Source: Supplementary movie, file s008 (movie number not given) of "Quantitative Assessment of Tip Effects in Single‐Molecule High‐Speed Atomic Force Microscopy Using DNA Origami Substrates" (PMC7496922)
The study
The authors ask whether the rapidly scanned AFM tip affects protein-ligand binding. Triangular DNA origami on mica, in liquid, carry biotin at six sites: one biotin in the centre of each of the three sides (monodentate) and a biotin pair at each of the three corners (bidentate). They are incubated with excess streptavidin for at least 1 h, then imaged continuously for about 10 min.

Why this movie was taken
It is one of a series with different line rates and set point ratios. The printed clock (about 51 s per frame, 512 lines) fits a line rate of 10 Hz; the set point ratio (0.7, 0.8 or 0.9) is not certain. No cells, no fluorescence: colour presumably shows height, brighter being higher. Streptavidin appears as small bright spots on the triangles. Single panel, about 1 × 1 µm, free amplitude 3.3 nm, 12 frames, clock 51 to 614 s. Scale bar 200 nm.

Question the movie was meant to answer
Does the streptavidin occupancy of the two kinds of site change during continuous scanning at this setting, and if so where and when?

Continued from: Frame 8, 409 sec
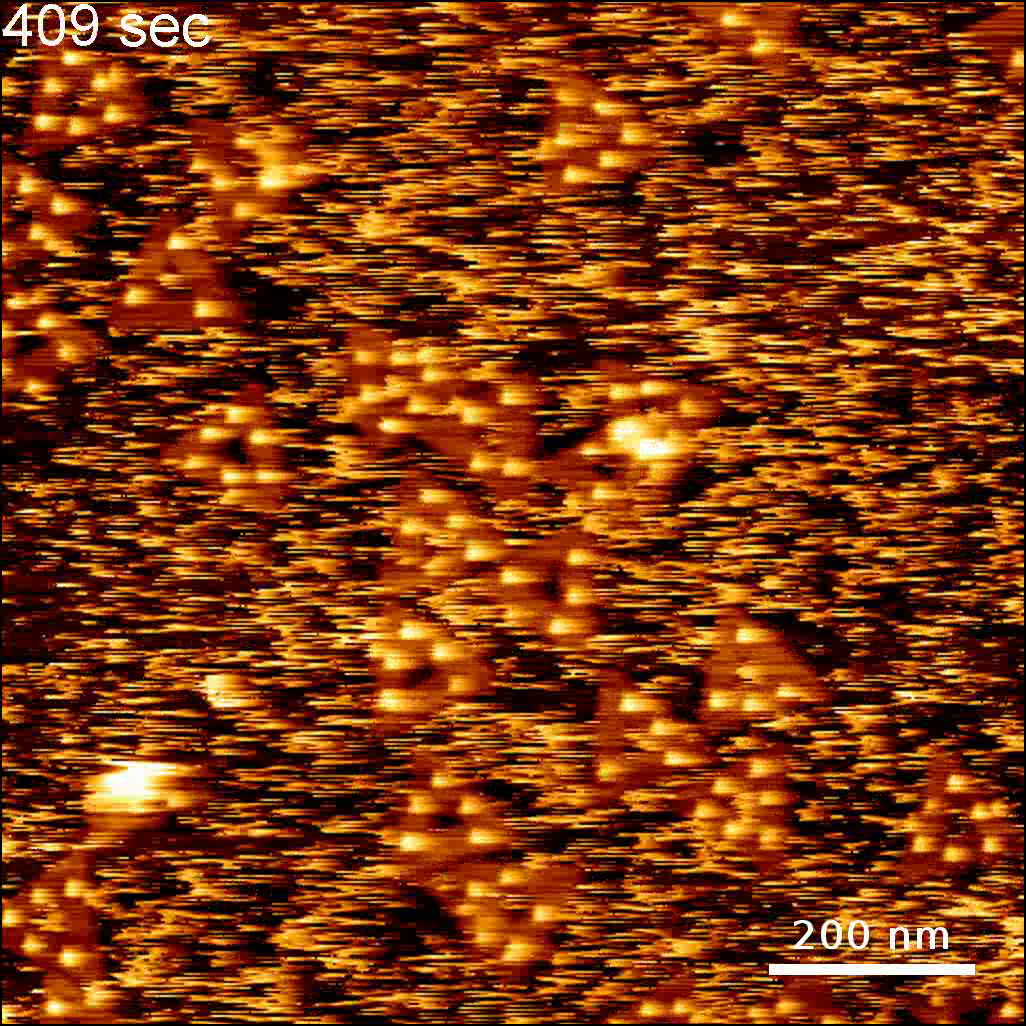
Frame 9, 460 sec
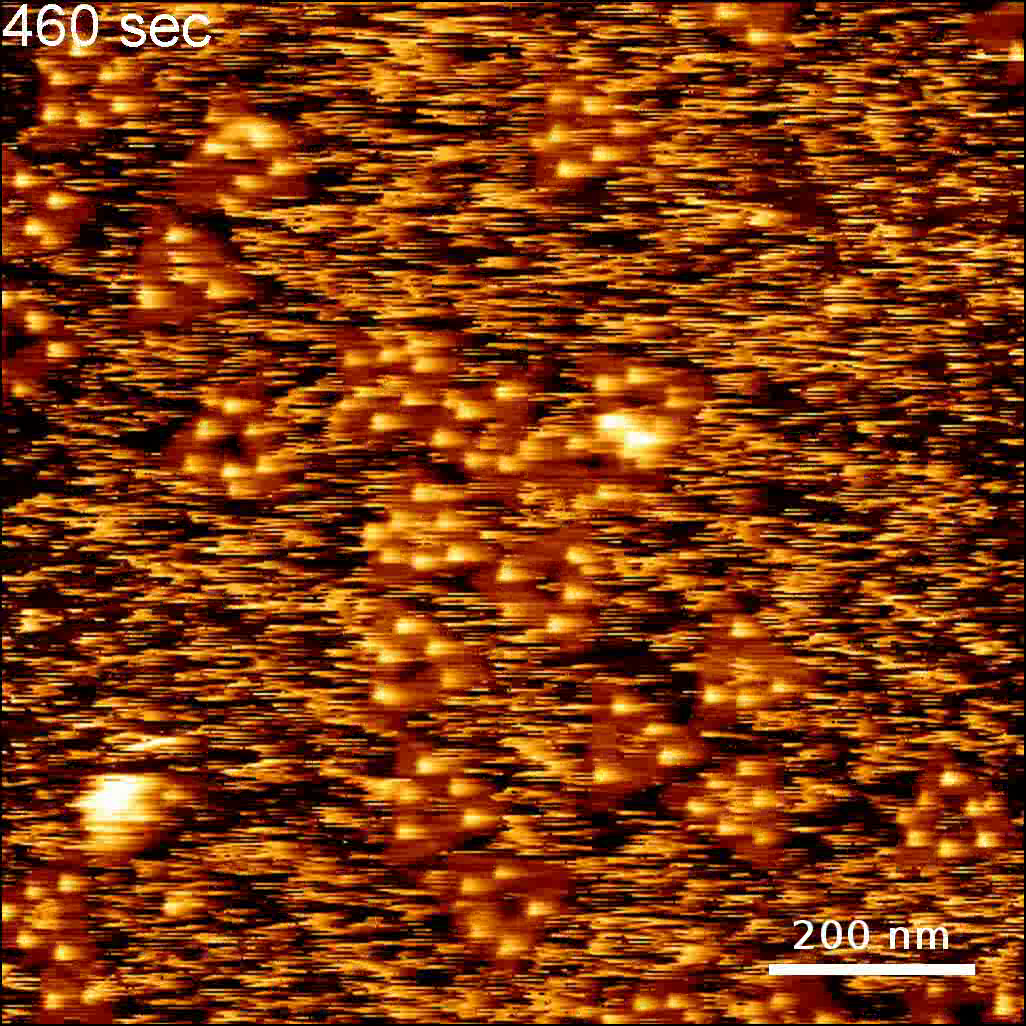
A whole origami swings round with its cargo, the largest rotation so far. Near the top left, the triangle with the raised arc turns about 70° counterclockwise, bringing the arc from its right side to its top, and its other proteins turn in the same order. The isolated triangle turns about 15° and the lower-centre triangle about 8° in the same sense, with three and five proteins still attached. Scaffold adhesion to mica therefore yields far more readily than biotin binding; tip drag or thermal motion could drive the turns.

The faded lower-left corner protein on the triangle above the bare-sided one is distinct again, beside a clear lower-side protein, so that bidentate corner did not lose its protein for good. A lifted or poorly tracked edge explains the fading best, although rebinding from solution cannot be excluded.

The central triangle's upper side stays bare, still the one convincing monodentate loss, while its lower side keeps a weak protein. The four-protein triangle at right holds its lower-side protein, slightly dimmer along with much of that scan. The small mass near the large aggregate has left, consistent with weak attachment.

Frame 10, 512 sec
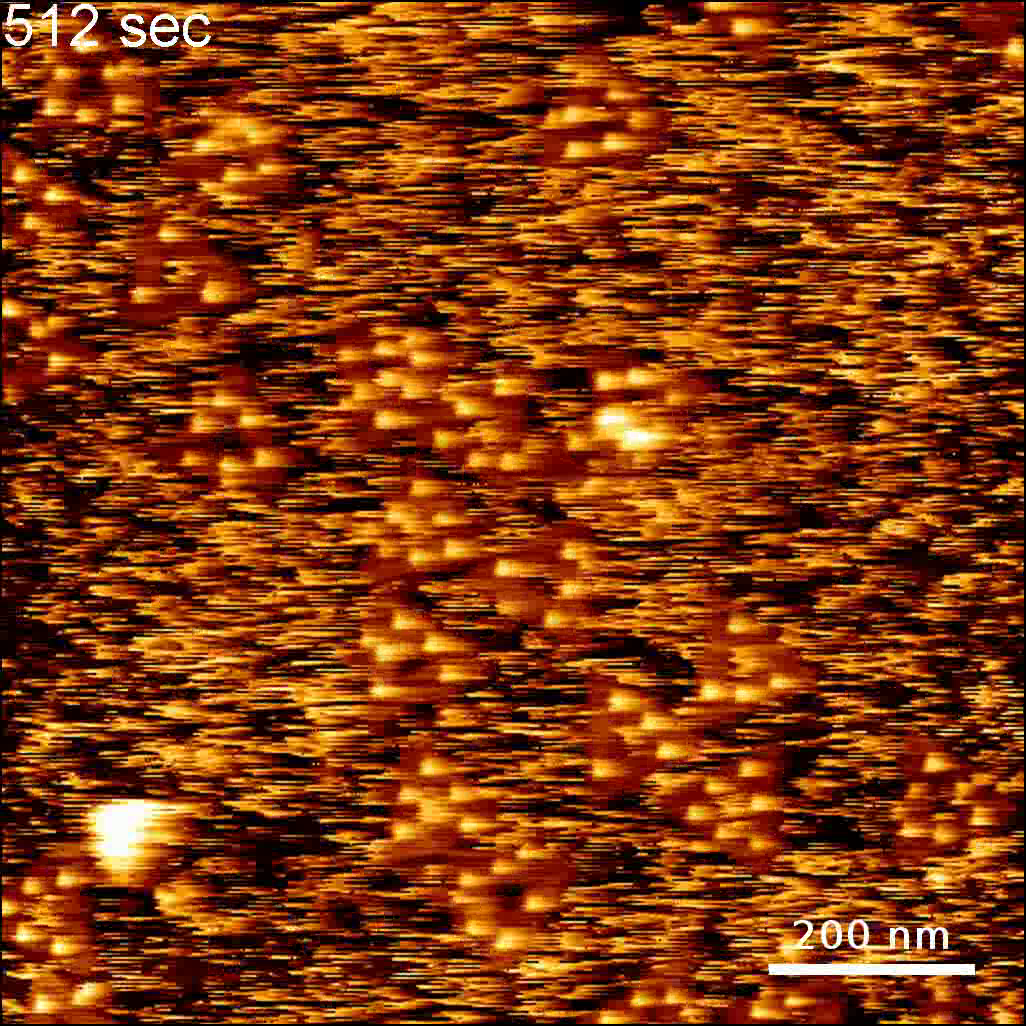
Streptavidin occupancy holds nearly steady, and the scaffold–mica contacts remain the part that gives way. The lower-right triangle moves roughly 15 nm toward the top of the field and turns about 10° counterclockwise, carrying its protein pattern with it. The upper-right triangle also shifts about 20 nm with at least five of its proteins clear; its top one is streaked. The isolated triangle stays close to its new orientation with three filled corners. A raised feature near its opening is not clearly at a side address, so I would not call it refilling. The arc-bearing triangle near the top left also stays turned, so its new contacts hold for at least one scan.

On the right-hand triangle, the lower-side protein is distinct. The central triangle has four clear proteins and a weak fifth on its lower side, and only its upper side is bare; the triangle below and to its left keeps five and its original vacancy. The triangle above that one shows its lower-left corner only weakly; since this corner has faded and recovered before, edge lifting or poor tracking is likelier than bidentate release.

The large aggregate shifts about 30 nm toward the lower-left triangle and its tall part broadens, whether pushed by the tip, drifting on the mica or gathering material.

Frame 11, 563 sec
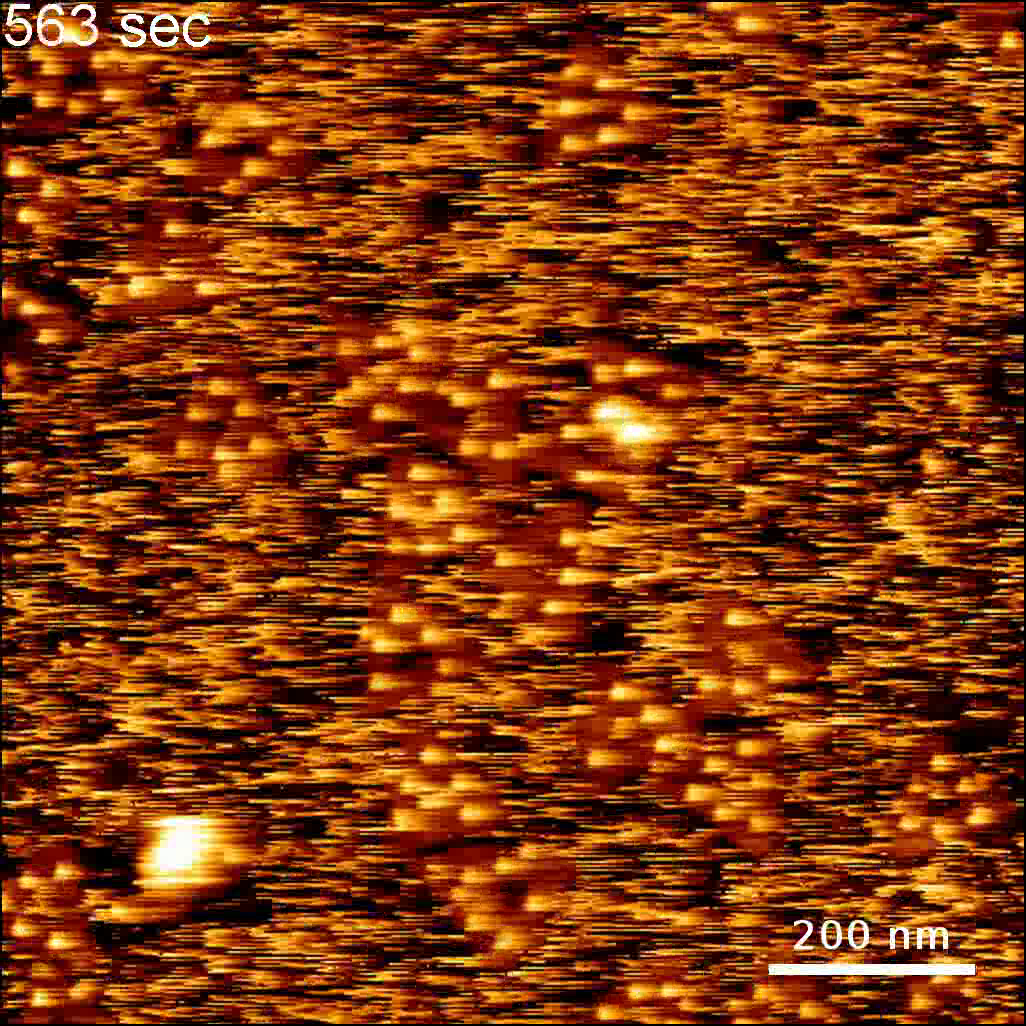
Streptavidin occupancy barely changes, while the poorly anchored aggregate moves most. The large mass shifts about 60 nm away from the lower-left triangle, whose four visible proteins stay in their pattern. Tip pushing probably contributes, though the mass may also diffuse by itself.

The central triangle keeps four clear proteins and a weak one on its lower side, and its upper side is still bare, so that single monodentate loss looks durable on this time scale. The triangle below and to its left keeps five with the lower side it never filled. On the triangle above that one, the weak lower-left corner protein is raised again, joined by a streak to its lower-side neighbour. A corner that dims and recovers twice is better explained by a mobile or poorly tracked edge than by bidentate release. On the bottom-centre origami, the lower-left protein has blurred along with the scaffold, which suggests motion or poor tracking.

The isolated triangle keeps three raised corners despite a smeared lower side. Many separate origami move roughly 10 nm toward the top together, probably as stage drift; some similar small slides in earlier notes may not have been scaffold slippage.

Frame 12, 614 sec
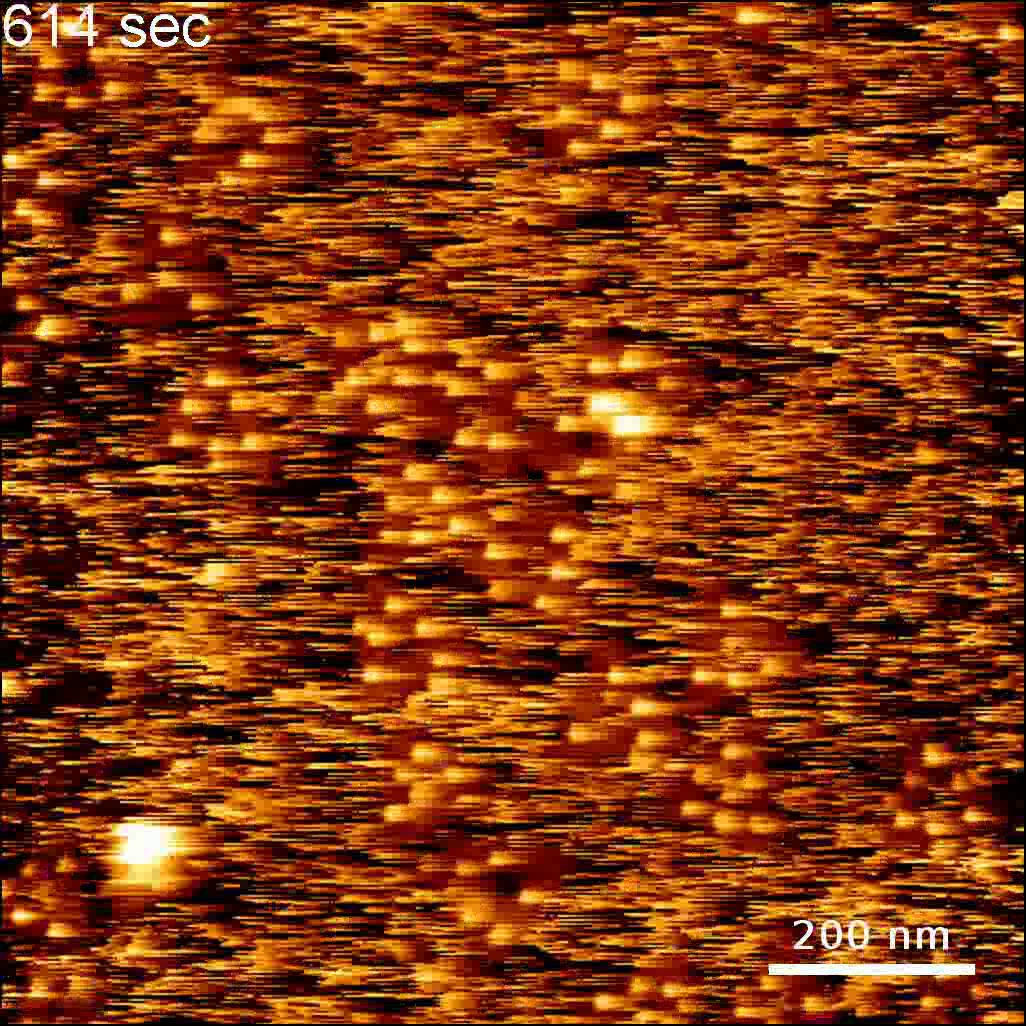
Streptavidin stays on nearly all addresses that can be read in this last scan, while scaffolds and aggregate keep moving. The triangle left of centre keeps six proteins, single-biotin sides included. The one at the lower-right edge shows four clearly and two faintly, too little to call a loss in so blurred a scan. The isolated triangle keeps its three corners and turns a little clockwise, part of the way back. A crowded triangle at lower right reorients with at least five still aboard. Most origami shift several nanometres together, as expected for drift, but the aggregate moves about 30 nm back toward the lower-left triangle, against its previous direction, so steady one-way pushing does not explain its motion.

The central triangle still has four clear proteins and a weak one on its lower side. Its upper side is bare to the end, so the one convincing loss remains monodentate and unfilled. The neighbour below and to its left keeps five and the vacancy it began with. Above that neighbour, the lower-side protein is distinct and the corner raised, which favours poor tracking over bidentate release. On the lower-centre triangle the right-corner protein has faded, but no later scan can test it. Under this setting, unbinding appears rare; the tip's role cannot be isolated from this movie alone.

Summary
Each DNA origami triangle displays streptavidin on single-biotin sides and double-biotin corners, while weak contacts hold the DNA to mica. At 51 s most readable triangles carry four to six proteins. One isolated triangle has filled corners and bare sides, and keeps that pattern to 614 s. Between 51 and 102 s a whole triangle with about four proteins disappears, and the upper side protein of the central triangle is lost and never returns. I follow about 66 filled addresses on 13 triangles; this is the only clear, lasting loss among them.

Scaffolds move far more than proteins do. The triangle left of centre turns by roughly 27° between 307 and 358 s with all six proteins aboard. Near the top left, a triangle carrying extra raised material turns about 20° by 409 s and about 70° more by 460 s, all counterclockwise, then stays turned. A corner protein on a central neighbour fades at 409 and 512 s and is raised again after each. Most origami end roughly 40–60 nm from their starting positions in a shared direction, so many small slides were drift; the rotations are better evidence of weak anchoring.

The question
The movie answers this partly. Occupancy at both site types stays nearly constant, with no confirmed corner loss. The one convincing loss is monodentate: the central triangle's upper side falls to the level of bare scaffold between 51 and 102 s and stays there to 614 s. Its lower-side protein is weak from the first scan and fluctuates around that level without a step, so it is not a loss. The bare lower side of the triangle below and to its left was already empty at 51 s. One event cannot establish a difference between site types or blame the tip. Each address is sampled once per 51 s, so fast release and rebinding would be missed. Late scans are blurred, partly by movie compression, and there is no unscanned control.

For comparison, streptavidin on another origami imaged at 20 frames per second switched on and off within fractions of a second, and mean occupancy fell about 40% at monodentate sites but no more than 10% at bidentate ones over about 105 s [PMC11475364]. The linkers, protein supply and scan conditions there differ.

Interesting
1. The isolated triangle's sides never clearly refill, and neither does the central upper side. Missing or unlabelled biotin staples were proposed for always-empty sites elsewhere [PMC11475364]; a staple pulled out with its protein, or little free streptavidin, could also explain it. Persistent vacancy is fairly certain; its cause is a guess. Adding fresh streptavidin during imaging, and comparing more firmly anchored biotin strands, would test it.

2. Triangles rotate, one by about 90° in two scans, with their proteins attached, so mica contacts probably yield before biotin bonds. I am confident of rotation, less so that the tip drives it. Varying divalent cations, force and scan direction, with pauses in scanning, would separate tip drag from thermal motion.

3. One corner protein dims and recovers twice (409 and 512 s) while the adjacent side protein stays raised. The DNA edge may flex or lift, although poor tracking or rebinding is possible; confidence is low. Faster small-area scans with simultaneous trace, retrace and error signals, in streptavidin-free buffer, would distinguish these.

